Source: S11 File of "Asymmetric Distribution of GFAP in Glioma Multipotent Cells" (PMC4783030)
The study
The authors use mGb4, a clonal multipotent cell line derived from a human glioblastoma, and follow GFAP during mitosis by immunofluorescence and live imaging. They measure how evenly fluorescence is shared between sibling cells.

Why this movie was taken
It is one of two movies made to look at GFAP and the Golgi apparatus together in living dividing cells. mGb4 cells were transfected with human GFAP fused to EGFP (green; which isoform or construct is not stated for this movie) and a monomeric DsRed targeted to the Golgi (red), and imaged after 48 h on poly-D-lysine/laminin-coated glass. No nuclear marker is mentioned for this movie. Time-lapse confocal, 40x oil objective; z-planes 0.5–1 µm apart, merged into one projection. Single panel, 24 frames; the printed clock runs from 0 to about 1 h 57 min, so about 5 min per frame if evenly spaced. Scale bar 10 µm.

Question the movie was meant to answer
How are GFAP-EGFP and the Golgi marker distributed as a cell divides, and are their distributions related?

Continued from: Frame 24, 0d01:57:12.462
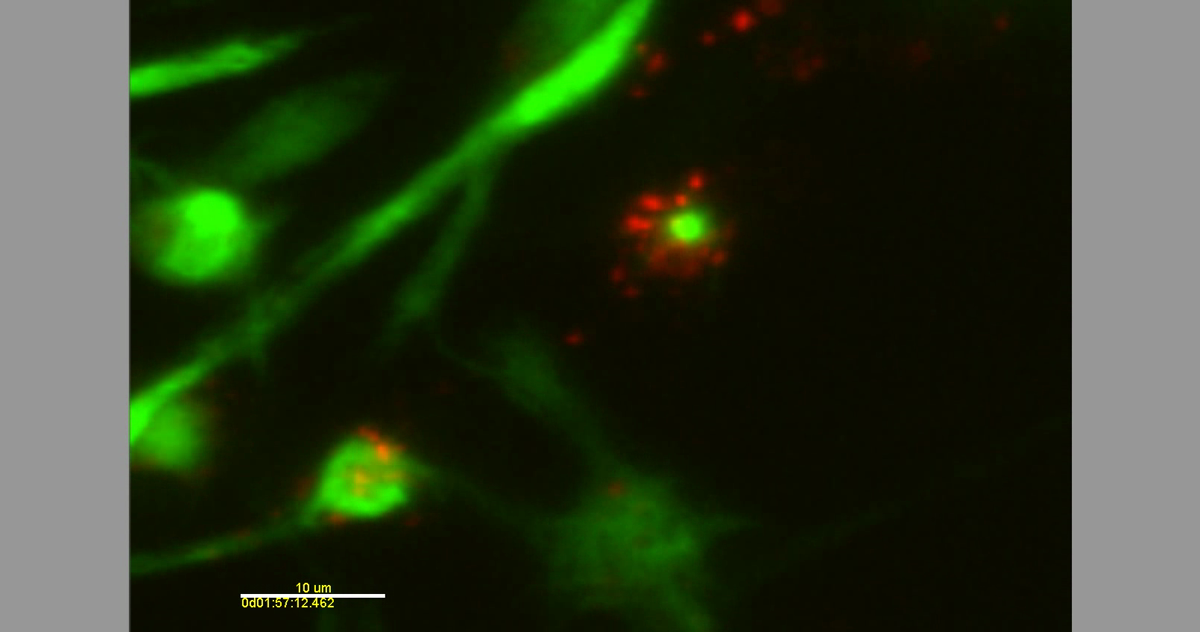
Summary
A dividing glioma cell must share out its GFAP filaments and its fragmented Golgi, then rebuild both. At 0 min the rounded, probably metaphase cell carried GFAP-EGFP as a crescent on one side, with Golgi puncta on both sides. It elongated by about 5 min and was two daughters by 10 min. Roughly four fifths of the GFAP signal went to one daughter, probably because it stayed assembled or anchored; about 60–65% of the Golgi marker went to the other. Both daughters regathered their Golgi by about 25–40 min, probably by dynein-driven transport, and it later loosened and regrouped repeatedly. From 35 min the GFAP-rich daughter polarized, concentrating GFAP away from its sister. By about 87 min GFAP ran into a process roughly 15 µm long, along a line already marked by a faint strand before 60 min. From about 92 min the cell body moved along it, away from its sister, at about 3 µm per 5 min. In the GFAP-poor sister, faint GFAP formed a streak from about 50 min, then a streak with a thin loop, which collapsed into a compact spot by 102 min. The imbalance lasted to 117 min.

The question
The movie answers partly. It clearly shows unequal GFAP-EGFP inheritance in this division: the crescent at 0 min foreshadows it, and the 10–31 min frames show one GFAP-rich and one GFAP-poor daughter. Free EGFP splits evenly in the study's control recording, so the bias is not just how any cytoplasmic protein behaves. Golgi marker entered both, with the larger share in the GFAP-poor cell, so the two were not shared in proportion. In the companion Golgi recording, GFAP is shared about evenly while the Golgi marker splits about 60:40, again without matching. Golgi also clustered on a similar schedule in both daughters here, so this did not require abundant GFAP. The markers often lay close together (46, 76 and 117 min), but projection cannot prove contact. One division cannot show whether the opposite bias is a rule or chance, and tagged, transfected GFAP may not report all endogenous GFAP.

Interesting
1. GFAP was polarized along the future division axis before any furrow appeared. In the companion Golgi recording GFAP is also a one-sided crescent beforehand, but the furrow cuts through it and both daughters get a share. So a lopsided crescent may not by itself decide inheritance; the angle between crescent and spindle may. Confident in both observations, not in the cause: the angle could be set by a polarity cue or by chance. Test: image from prophase with DNA and spindle markers, rotate or perturb the spindle, and use phospho-site GFAP mutants.

2. The GFAP-rich daughter migrated along its process within two hours, while its sister moved little, and most bright Golgi pieces trailed behind, as reported for cells on narrow adhesive lines (PMC8963884). GFAP inheritance might bias motility, or an available neighbouring process might guide this cell. Movement is clear; the link to GFAP is speculative. Test: track many sister pairs, with GFAP knockdown and centrosome and nuclear labelling.

3. The poor sister's GFAP streak and loop condensed into a spot among Golgi puncta, which later shifted. It could be an aggregate, a filament tangle beside the centrosome, or an end-on bundle. Moderately sure it is compact, unsure what it is. Test: FRAP, electron microscopy, and staining for vimentin, ubiquitin and pericentrin.

